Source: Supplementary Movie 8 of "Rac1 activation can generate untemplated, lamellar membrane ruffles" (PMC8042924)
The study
The authors combine lattice light-sheet microscopy, which gives fast volumetric imaging of living cells, with optogenetic control of the small GTPase Rac1, to study membrane protrusions on the upper (dorsal) surface of cultured human retinal pigment epithelial (RPE1) cells.

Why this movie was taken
It combines two stimuli. The cell expresses photoactivatable Rac1 (PA-Rac1), active under 445 nm light, and is in medium with 100 nM PMA, a chemical that induces membrane ruffling. The activating light is wide-field and is switched on and off during the experiment; the times of switching are not printed in the first and last frames. There is one panel. The signal is fluorescent PA-Rac1 itself (probably the mCherry fusion), which is membrane localized; the dark red to yellow-white scale appears to show fluorescence intensity. It appears to be a rendered or projected view of the volume, probably from above. The clock runs from 0:00 to 26:43 (apparently min:s). Scale bar 5 µm.

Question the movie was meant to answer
How do the shape and movement of the cell's membrane protrusions change over time when PA-Rac1 is switched on and off in the presence of PMA?

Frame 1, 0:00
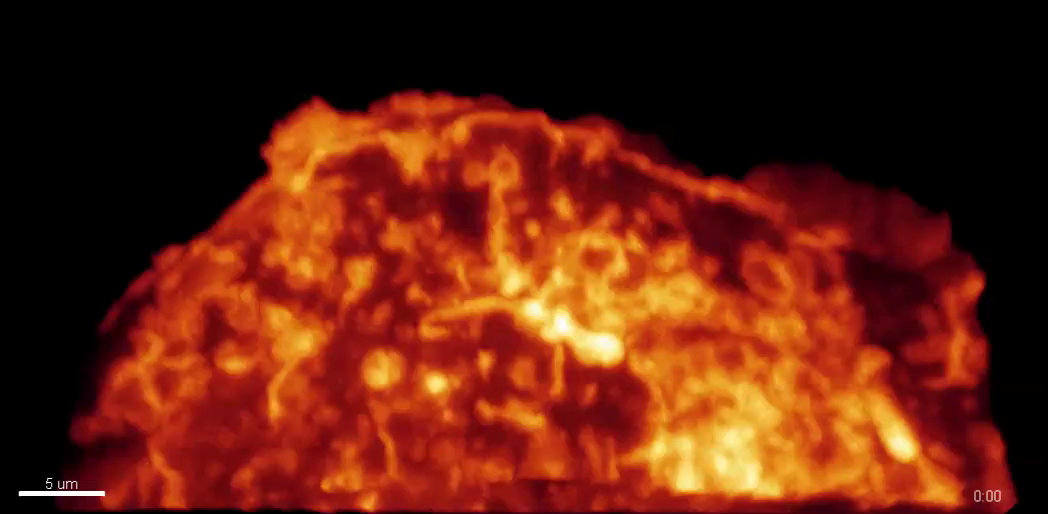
This is part of one RPE1 cell, whose plasma membrane is pushed into sheets by the actin cortex beneath it. Normally, GTP-loaded Rac1 engages the WAVE complex, which drives Arp2/3 to build branched actin; where the sheet lifts off the substrate or rises from the dorsal surface, it forms a ruffle. In PA-Rac1, a LOV domain blocks effector binding until 445 nm light opens it, and in the dark it closes again within about a minute, as known from other work. PMA mimics diacylglycerol and activates protein kinase C, among other targets, so it can promote ruffling independently of the photoswitch. The experiment asks how switching Rac1 reshapes protrusions against that background. No light label is printed here, but the study's Movie 10 shows the same cell with its light status marked, and matching its folds puts this frame in a light-on period.

The cell already has a folded surface: narrow ridges cross the dorsal membrane, several curl into rings, and a long ridge runs just inside part of the margin, with a thin, faint lamella spreading beyond it. The rings could be cup-shaped ruffles or forming macropinosomes, and the compact round bodies are probably vesicles or tight folds; one frame cannot separate these. Active Rac1 and PMA both probably contribute to this ruffled state. PA-Rac1 brightness reports protein and stacked membrane, not Rac1 activity.

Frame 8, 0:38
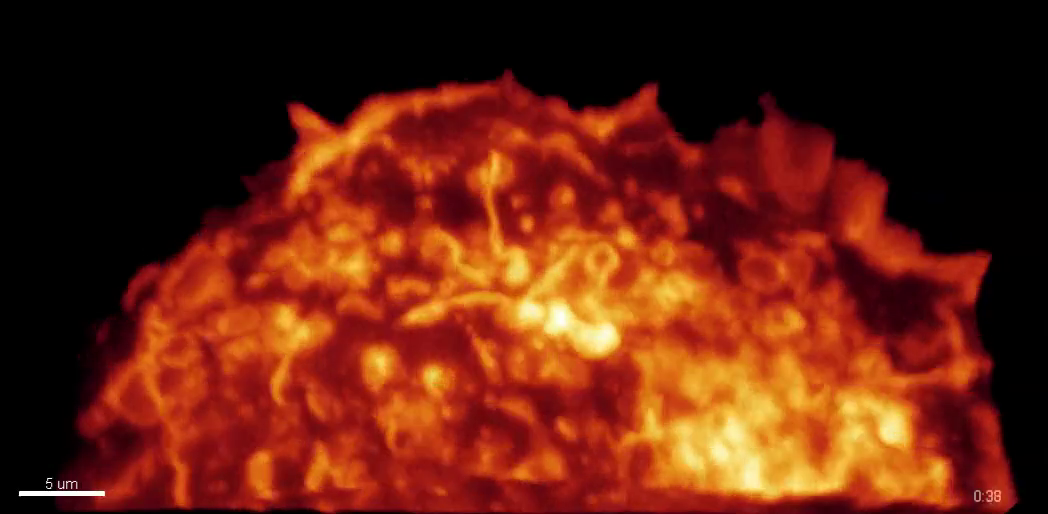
The cell is pushing its margin out and folding it into ruffles, while most of its dorsal ridges stay in place. The faint lamella beyond the marginal ridge spreads first, reaching about 4 µm farther out at its greatest advance. By 38 s it has split into upright-looking, overlapping folds, and pointed peaks have risen elsewhere along the edge. Several micrometres in under a minute fits Arp2/3-driven actin assembly, probably combined with the sheet lifting and tilting, which a projected view cannot separate from true extension. The folds' brightening probably reflects membrane stacked along the line of sight rather than new PA-Rac1. The peaks may be corners where neighbouring sheets meet or stiff actin bundles.

On the dorsal surface, the broad central ring tightens into a small one, perhaps a cup closing toward a macropinosome, though a collapsing fold would look similar. Light is on throughout, so active PA-Rac1 probably helps drive this surge. The moment the light came on is not in the movie, however, so PMA could contribute as much.

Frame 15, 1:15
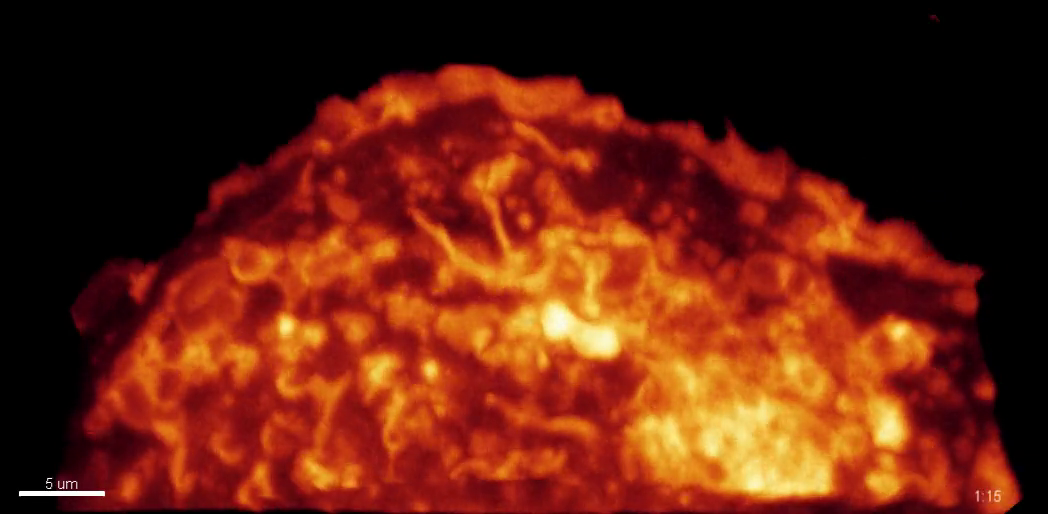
The cell is swapping one set of ruffles for another. The tall folds on one flank sink back toward the cell body by roughly 3 µm and their peaks flatten, while the neighbouring leading margin broadens and advances about 1 µm, and a thin new lamella spreads on the opposite flank. Advance and collapse at the same time suggest local turnover of branched actin, probably with retrograde flow pulling old sheets inward. Since light is on over the whole field during this minute, ruffles collapse even while PA-Rac1 is being activated, so light does not hold individual sheets up.

Near the collapsing folds, a curved ridge rolls inward into a ring by 1:04, and its rim then gains a bright spot. This resembles a macropinocytic cup, though sealing is not visible. The central dorsal ridge breaks up between about 1:04 and 1:10, as if it loses its actin support or folds down. The small central ring becomes a short ridge, which weakens the earlier cup-closure reading and favours a collapsing fold.

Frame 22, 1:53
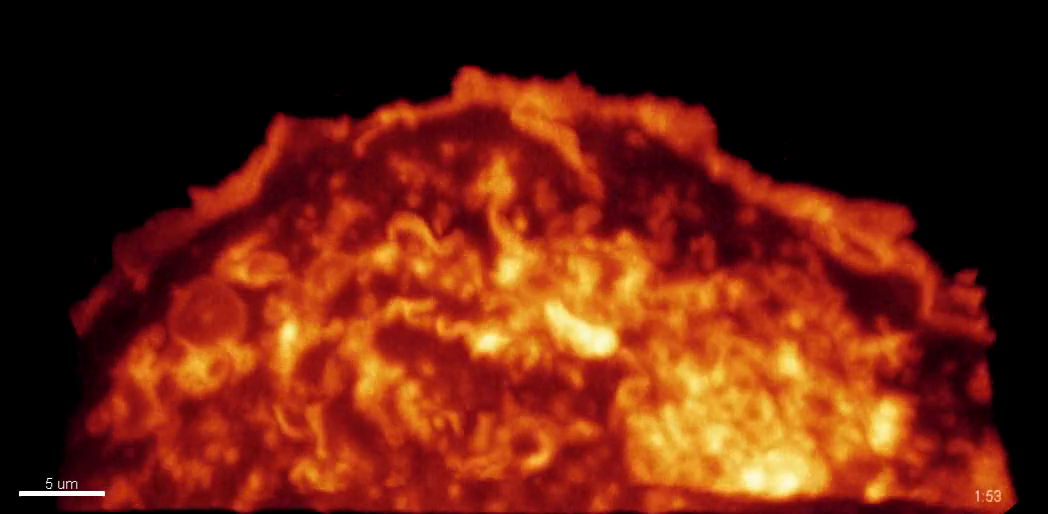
The cell is now advancing another part of its margin, so protrusion is moving around the edge rather than stopping. One flank creeps out slowly until about 1:36, then a thin sheet extends to a total of roughly 2 µm by 1:53. Its bright rim over a faint interior suggests a lamella whose edge is curling upward into a ruffle. On the opposite flank the folds open into a loop with a double edge, and small peaks reappear. Just inside the leading margin, a thin ridge widens into a sheet, probably by tilting or growing. A curled, bright edge now lines nearly 60% of the margin, about twice the share at 0:00, so under light the cell has gone from scattered folds to a more widely ruffled rim. The light goes off at about 1:50.

Near the advancing flank, a faint, wrinkled body becomes a smooth disk about 4 µm across by 1:26 and keeps that form. This would fit a large macropinosome rounding up after closure, but an open cup seen face-on is not excluded. Elsewhere, dorsal ridges curl and shorten, consistent with local actin assembly and disassembly.

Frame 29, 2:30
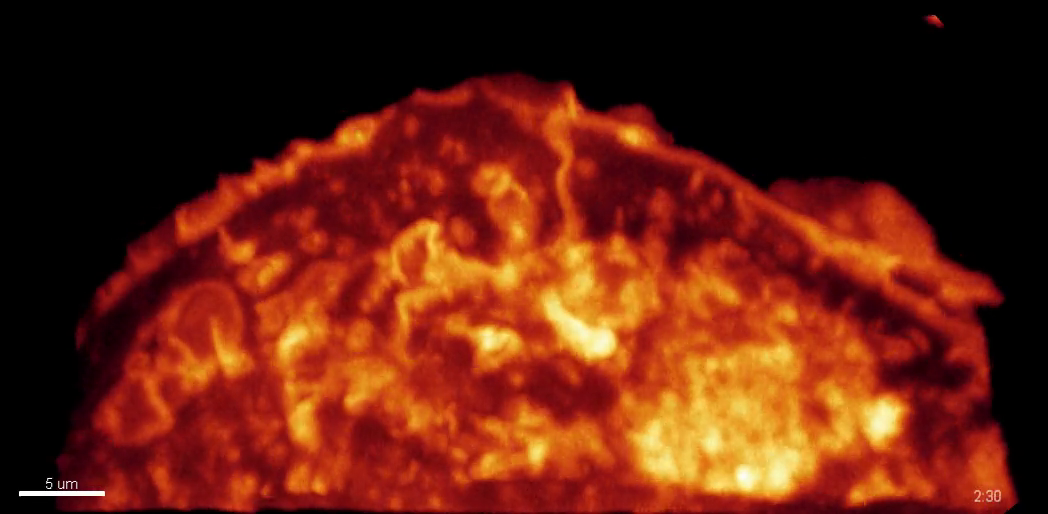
The cell is folding its leading margin back while pushing out a new sheet on one flank, so local turnover continues just after the light goes off. On that flank, the looped folds first draw together into a compact ridge until about 2:09. A broad lobe then emerges beyond the ridge by 2:19 and grows more slowly to 2:30, advancing roughly 1 to 1.5 µm. Renewed Arp2/3-driven assembly in front of the folded ruffle would explain this, though an upright sheet tipping outward, or a pressure-driven bleb, could also give its smooth outline. Some PA-Rac1 may still be open this soon after switch-off, and PMA could also drive the sheet. Across the rest of the margin, peaks flatten and folds narrow to a thin rim, probably as old actin is disassembled or drawn inward.

The sheet just inside the leading margin thins into a ridge running inward from the edge, probably turning upright. Two dorsal ridges curl into loops, possible cups whose closure is not visible. The disk elongates and sharp ridges cross its lower border, weakening the sealed-macropinosome reading and favouring an open cup or overlapping folds.

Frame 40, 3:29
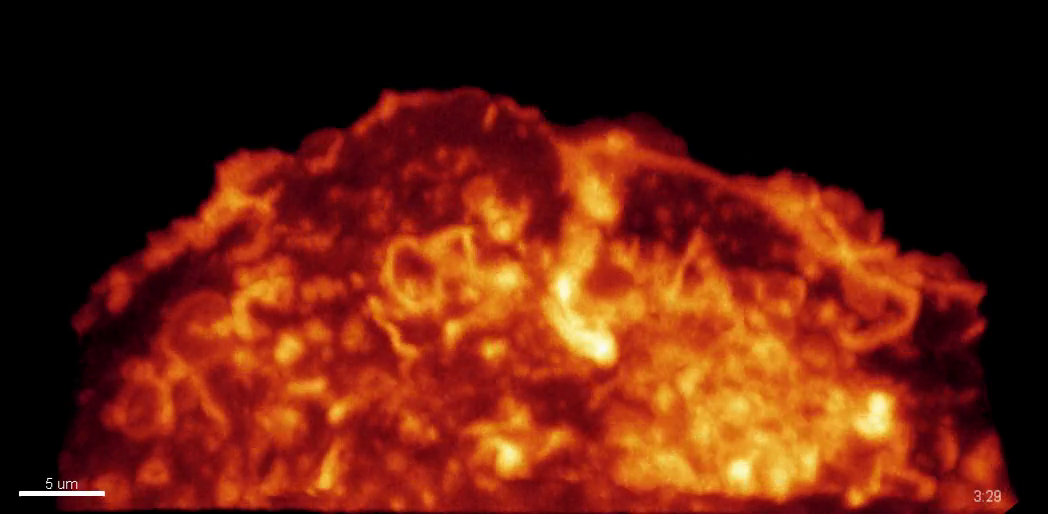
The cell retrieves the lobe it had just pushed out, then starts new sheets at several places along its margin. By 2:41 the lobe's smooth outline turns toothed, and by about 3:02 it has folded back onto the ridge. This pleating weakens the bleb reading and favours a thin actin-supported sheet, probably collapsing as its branched network is disassembled or drawn inward. Beside it, the ridge's inner end bends into a hook by 3:02 and curls by 3:29 into a wide, cup-like loop, with no visible closure.

The thin ridge behind the leading margin slowly widens, then joins the central dorsal ridge in a continuous band, perhaps one sheet tipping sideways or two folds meeting. The looser central loop forms a clearer ring, while the flank disk loses its border, further weakening the sealed-macropinosome reading.

Between 3:18 and 3:29, rounded sheets appear on both flanks and the leading margin broadens. The light has been off for about 90 s by then, longer than the LOV domain needs to close, so photoactivation does not explain this burst; PMA-driven or spontaneous ruffling is more likely.

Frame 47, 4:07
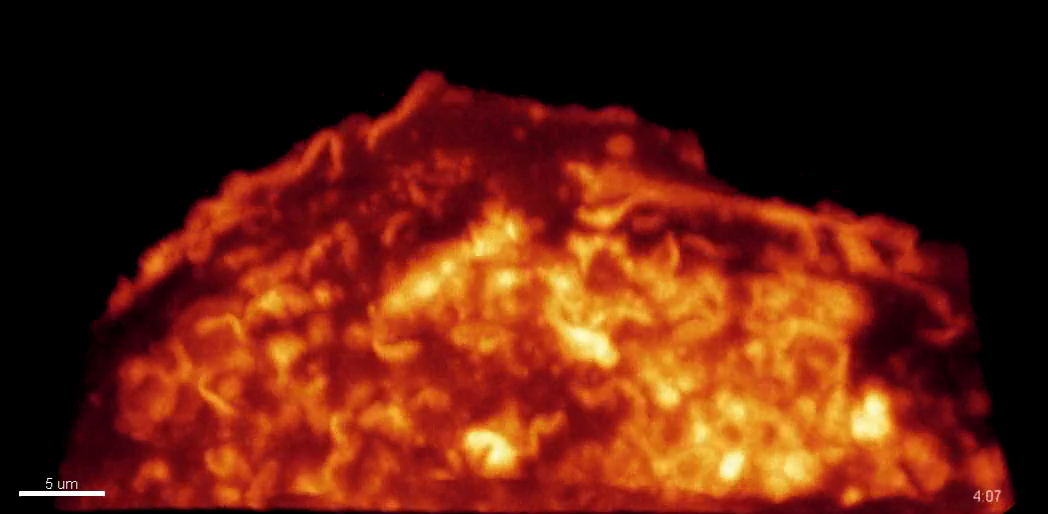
The cell is folding its large, open dorsal ruffles into compact membrane masses while its margin keeps remodelling locally. The wide flank loop fills in by 3:40, then rounds and moves inward to join the dorsal folds by 4:01. The central ring fills over the same period and becomes a dense oblique ridge by 3:56. Both changes fit sheets folding down as actin support is lost or drawn inward. Cup closure is possible, but no separate vesicle is visible. The central band breaks from the marginal ridge at about 3:40, which favours two folds meeting briefly over one lasting sheet. More short, curled ridges now cross the dorsal surface, probably small new ruffles.

At the leading margin, a thin lamella advances roughly 1 µm and rises to a peak by 3:56, probably through renewed Arp2/3-driven assembly. Most of both flanks sink back by 1 to 2 µm, so the earlier burst was not sustained. The light is off throughout. Collapse of the large dorsal folds into compact masses is what reduced Rac1 drive would be expected to cause, while the small new ridges and the advancing lamella show that some protrusion continues in the dark with PMA present.

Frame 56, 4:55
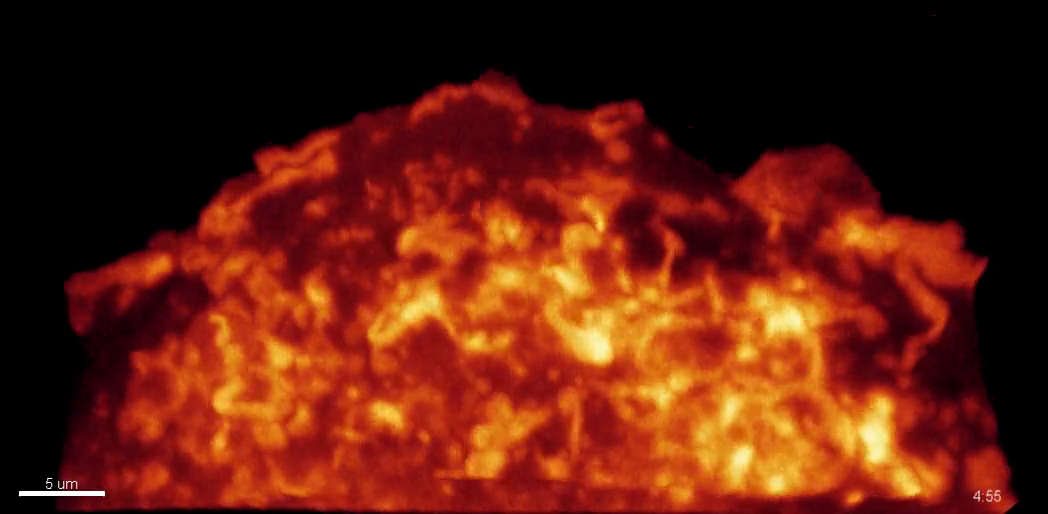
The cell enters a stronger round of protrusion, raising large sheets on both flanks. On one flank, a low bulge beyond the marginal ridge grows fastest from 4:23 to 4:49, becoming a lobe about 8 µm wide that reaches 3 to 4 µm past the old edge. Its broad, angular outline fits an Arp2/3-built sheet better than a bleb, although tilting could add to its apparent reach. Beside it, the faint outer lamella brightens from its corner at 4:23 and joins the ridge in a thick band by 4:39, probably by folding upright. The opposite flank sends out a sheet about 2 µm, mostly after 4:28.

On the dorsal surface, one compact mass loosens into short ridges by 4:39, so it was probably a reversible fold rather than a sealed macropinosome. The broad central fold also divides into curled ridges.

The light has been off for more than two minutes, so this near-synchronous growth on both flanks is not a response to PA-Rac1 being switched on. PMA, acting through endogenous Rac1 or other routes, is the likelier drive, though the cell's own ruffling rhythm cannot be excluded.

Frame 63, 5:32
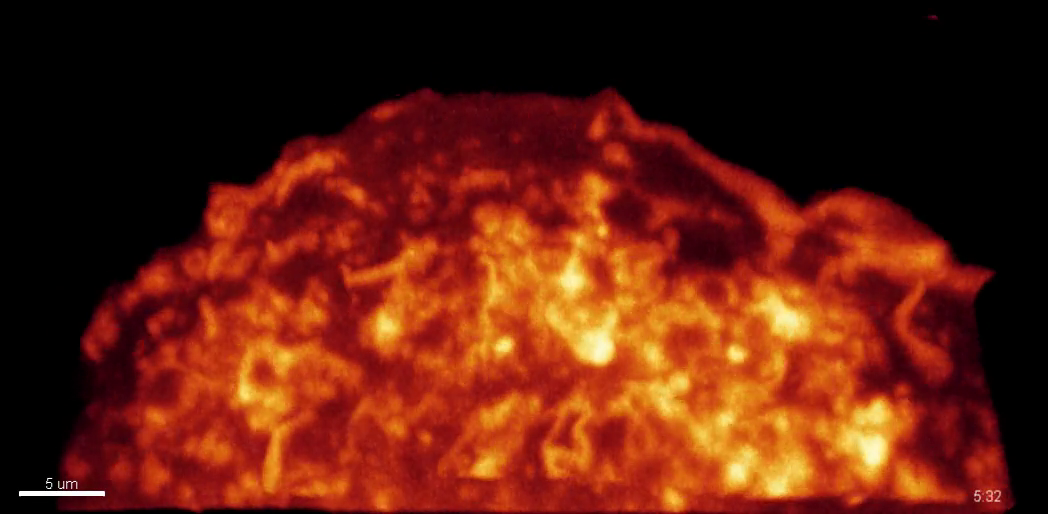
The cell ends its two-flank surge and folds the new sheets back, while curling a neighbouring stretch of margin upright. The large flank lobe begins to buckle into a thicker fold by 5:11, then settles by 5:22 into a lower, rounded ridge, its top about 2.5 µm back. The opposite flank also withdraws by 1 to 2 µm, and the leading rim loses its peak, leaving a broad, faint lamella. Actin disassembly and inward flow probably bring these sheets down, though tipping would shorten them too. Between lobe and leading margin, the faint edge gains a continuous rim by 5:22 that thickens afterward, with little advance, so folding fits better than extension.

On the dorsal surface, a zigzag ridge compacts and then opens into a ring by 5:27, and a short ridge nearby becomes a loop. Both could be cups; neither visibly seals. The dark gaps at 5:11 and 5:27 vanish by the next frames, so they are imaging dropouts.

The retreat begins in the dark, before the light returns at about 5:20, so neither switching Rac1 off nor switching it on explains it; ordinary turnover of the sheets would. The new rim appears just as the light comes on, too close in time to tell which came first.

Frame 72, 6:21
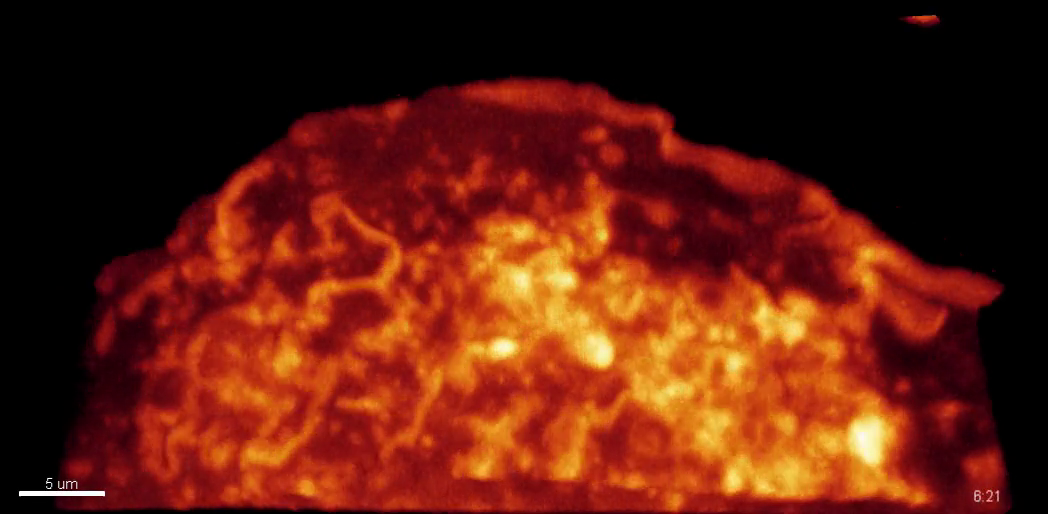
With the light now on, the cell is smoothing and broadening its margin while joining dorsal folds into longer ruffles. The large flank lobe keeps sinking, by nearly 2 µm in all, and merges into an almost straight edge by about 6:05. Just inside it, a short ridge bends into an open pocket by 5:43, then widens and meets the marginal fold at a bright junction, probably where membrane overlaps. The neighbouring leading margin instead creeps out about 1 µm behind a thin rim, and the opposite flank replaces several teeth with a smooth lamella. Rac1 activated all over the cell would be expected to drive Arp2/3 along the whole edge, and this even advance with fewer teeth fits that, though one light period cannot prove it.

On the dorsal surface, a 5 µm ridge links with a small loop between 5:54 and 6:15, making one sinuous ruffle over 10 µm long. Longer, joined ruffles also suit stronger Rac1 drive. Both the ring and the loop proposed as cups lose their openings without a distinct new vesicle appearing, which favours folds collapsing over macropinocytosis.

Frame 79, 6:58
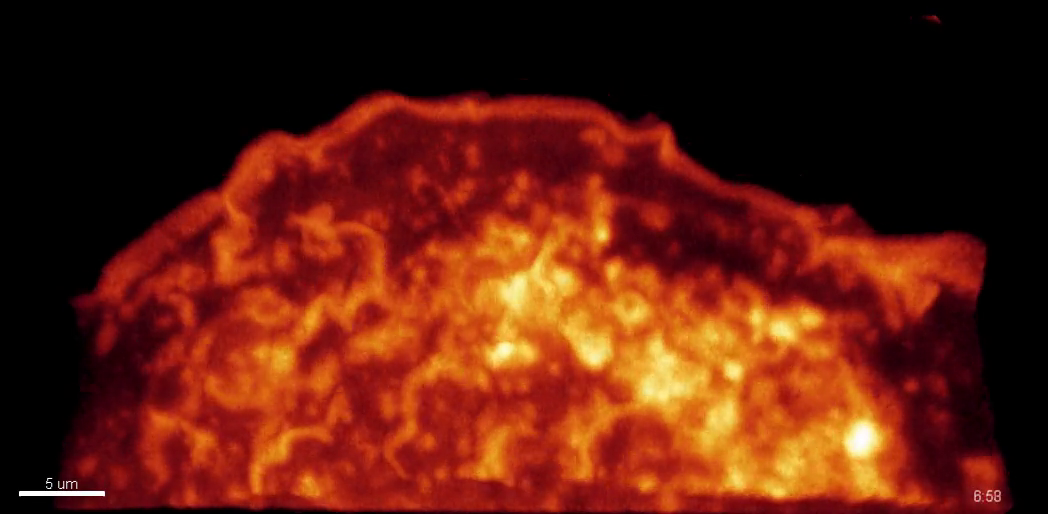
The cell is curling most of its margin into a continuous ruffled rim while shifting protrusion along its edge. On one flank, the uneven lamella fills its notches, advancing about 1 to 1.5 µm, and by 6:47 has a thickened border that joins the curved ridge just inside. The leading margin draws back about 1 µm as its broad fold narrows to a rim. Renewed Arp2/3-driven assembly probably extends the flank, while edge lifting and inward actin flow form the border.

On the opposite flank, the marginal fold swings outward by 2 to 3 µm, and its gap with the pocket's lip closes between 6:31 and 6:47. The result is a fan-shaped sheet with no distinct vesicle, favouring overlapping or tilting folds over macropinocytosis. Next to it, the edge retreats by up to 2 µm and a small peak rises.

On the dorsal surface, a thin ridge emerges from the central mass, while the long sinuous ruffle shortens. The share of margin with a bright, curled edge has nearly doubled since the light returned, from about 0.3 to nearly 0.6, so rim curling probably depends on active Rac1. The light goes off at about 6:40, and the rim is still intact at 6:58, as would be expected if PA-Rac1 and the actin it built take tens of seconds to decay.

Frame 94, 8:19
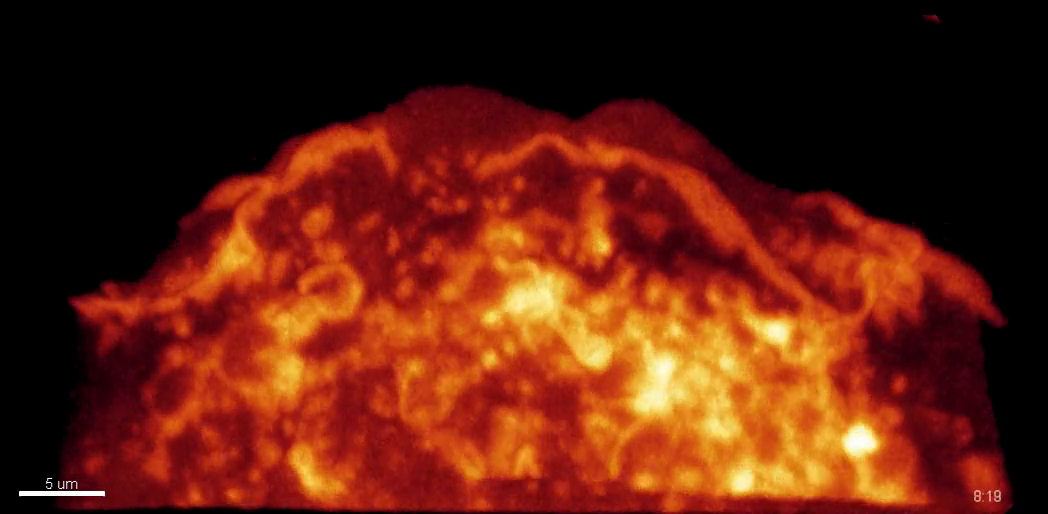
The cell is renewing its leading margin by carrying the old ruffle inward and spreading a fresh lamella beyond it, and it does so in the dark. The rim breaks at the front by 7:09, about 30 s after the light goes off, and by 7:25 a faint sheet lies outside it. This sheet grows into two smooth lobes by 7:52, then slows, ending roughly 0.5 to 2 µm beyond the old edge while the ruffle has moved about 2 µm inward. New Arp2/3-built actin at the tip, with retrograde flow carrying the older fold, would explain both; the lobes' dimness suggests a single, flat membrane sheet. The rim's break suits loss of Rac1 drive, whereas the fresh lamella must be driven by something that does not need the light, probably PMA or the cell's own Rac1.

One flank withdraws by about 2 µm, mainly between 7:25 and 7:41, then sends out a small new fold. The opposite fan-shaped sheet spreads outward. On the dorsal surface, a ridge curls into a tightening hook, possibly a cup, with no visible closure. A nearby fold leaves a persistent round body of 1.5 to 2 µm, perhaps a macropinosome or compact fold.

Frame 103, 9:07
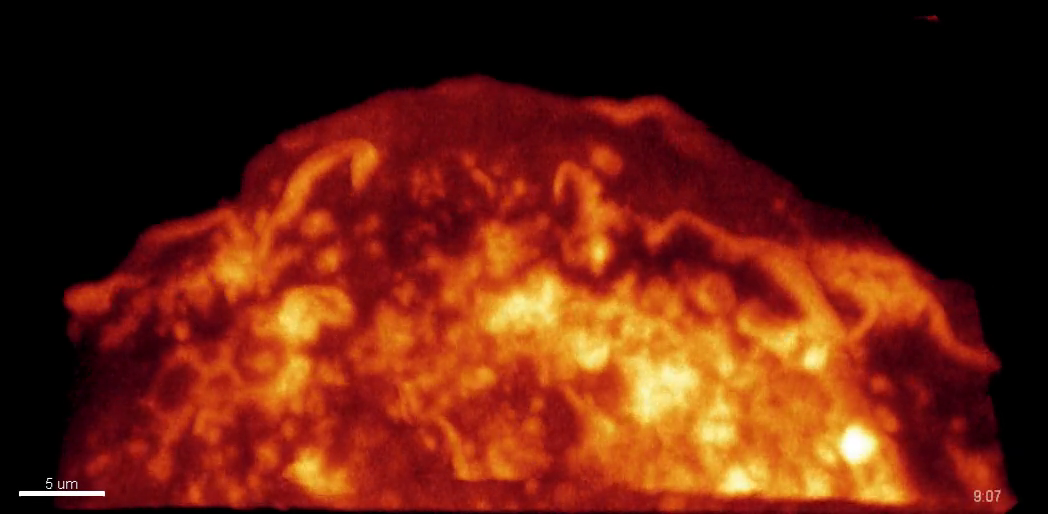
The cell is merging its marginal lobes into one broad, flat lamella while carrying the old ruffles inward, extending the renewal begun before 8:19. The notch between the lobes largely fills by 8:35, and the sheet then spreads about 1 to 1.5 µm around one shoulder. Behind it, the long marginal ruffle moves inward roughly 2.5 to 3 µm and splits by 8:56, leaving a hooked fragment. Arp2/3-driven assembly at the edge with retrograde flow behind it would explain both. By 8:35, one short part of the new edge is already curling into a fresh rim.

The fan-shaped flank repeats this sequence: its fold draws inward and a faint sheet lies beyond it by 8:51. The opposite flank fills its recess as the ridge inside fragments. The light is off throughout, so the edge spreads and flattens without photoactivation; only about a tenth of the margin still has a curled rim. Folding of the edge therefore falls away in the dark while spreading goes on, with PMA a likely support.

The dorsal hook becomes a compact mass; whether it collapsed or closed as a cup remains unclear.

